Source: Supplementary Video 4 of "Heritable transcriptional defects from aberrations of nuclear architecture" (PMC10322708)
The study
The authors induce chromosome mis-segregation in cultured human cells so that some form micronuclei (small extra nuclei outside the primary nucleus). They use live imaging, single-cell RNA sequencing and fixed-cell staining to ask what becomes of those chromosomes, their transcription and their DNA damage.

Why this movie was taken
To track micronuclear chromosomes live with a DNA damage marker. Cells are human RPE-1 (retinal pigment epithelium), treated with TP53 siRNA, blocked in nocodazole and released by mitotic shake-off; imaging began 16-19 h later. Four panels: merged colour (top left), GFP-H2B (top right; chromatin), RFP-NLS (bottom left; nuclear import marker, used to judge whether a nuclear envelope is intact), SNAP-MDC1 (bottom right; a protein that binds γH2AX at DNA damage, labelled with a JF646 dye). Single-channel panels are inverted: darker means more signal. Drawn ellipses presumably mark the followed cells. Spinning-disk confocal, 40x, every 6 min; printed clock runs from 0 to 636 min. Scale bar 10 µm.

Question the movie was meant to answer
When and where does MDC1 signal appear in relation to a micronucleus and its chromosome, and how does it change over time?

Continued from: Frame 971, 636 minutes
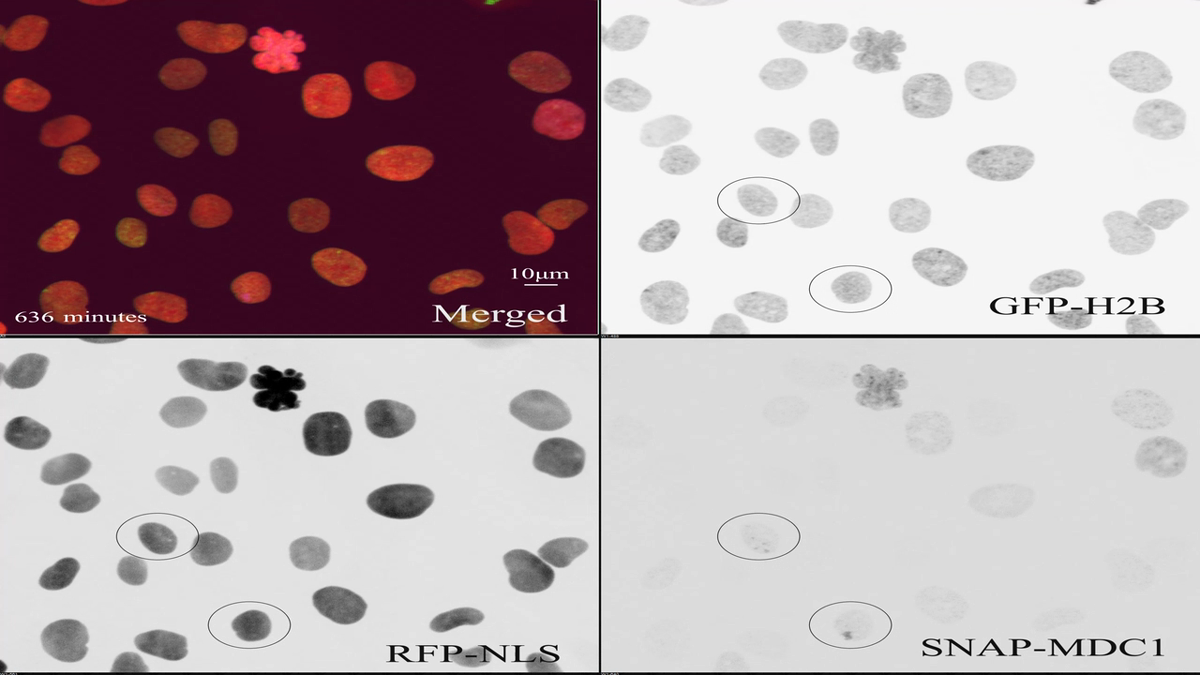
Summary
A micronucleus is a small nucleus whose envelope can fail independently of the primary one. H2B shows its chromatin, RFP-NLS its barrier, and MDC1 damage marking. The followed cell begins in interphase with a micronucleus holding faint RFP-NLS. This reporter is steady through 162 minutes and gone by 168, an abrupt rupture, while the primary nucleus stays filled. A faint, even MDC1 signal on the micronucleus drops to a trace in the same step. The micronucleus does not recover its barrier, and no MDC1 focus is detectable on it before mitosis. The primary envelope opens between 294 and 300 minutes. By 306, MDC1 marks one spot at the edge of the condensed chromosomes, about three times the level on the others, and it persists to 312. The chromosomes align by 324 and separate by 330, while the spot is hard to resolve from 318. From 348 minutes one daughter nucleus carries a distinct MDC1 focus, with no separate micronucleus and RFP-NLS retained. The presumed micronuclear chromosome has therefore probably rejoined the main chromatin. The focus strengthens in early G1 and is still present at 636 minutes, almost five hours later, while the sister keeps a few weak puncta.

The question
The movie answers partly. MDC1 forms no focus on the micronucleus before or after rupture (0–282 minutes; see 198), appears at its probable position just after primary envelope breakdown (306–312), and marks one daughter nucleus from 348 to 636 (see 420 and 636). The timing is clear in this cell. The chromosome's identity is less so, because its H2B merges with the other chromosomes and the focus is not continuously resolved through anaphase. Two companion movies support it: there the ruptured micronuclear chromatin is still a separate H2B body in mitosis, is itself marked by MDC1, and a daughter nucleus then carries the mark. The cause is open: MDC1 may have reached existing γH2AX, or new breaks may have formed at mitotic entry. Persistence could reflect unrepaired DNA or lasting marked chromatin. A few chosen cells cannot show how common this is.

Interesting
First, strongly unequal inheritance: one daughter holds the focus, while its sister has two or three weak but persistent puncta, roughly a fifth of the main signal (420, 546, 636). Clustered fragments passing mostly to one daughter, as reported elsewhere [PMC10307639], both chromatids going one way, or poor replication would each fit. The puncta may be a minor share or unrelated lesions. I am confident of the asymmetry, not its cause. Chromosome-specific live labelling followed by FISH and γH2AX staining of both daughters, with and without CIP2A, would test it.

Second, a primary nucleus lost about half its RFP-NLS by 216 minutes and largely refilled by 234 without losing MDC1, whereas the micronucleus never recovered and lost its faint MDC1. Repair capacity and MDC1 retention may differ between compartments. I am confident of the contrast, though it rests on one example each. Imaging CHMP4B and cGAS or BAF, with ESCRT-III depletion, would test it.

Third, the strongly MDC1-expressing neighbour loses nuclear RFP-NLS at about 300 minutes, regains it only from about 378, and has one lobed nucleus by 420 that is flower-shaped at 636. That is over an hour without nuclear import, against about 40 minutes in the followed cell. It may have left mitosis without dividing, perhaps because of overexpression. I am only moderately sure, as it lies partly outside the field. Tracking with tubulin labelling across MDC1 expression levels would test this.

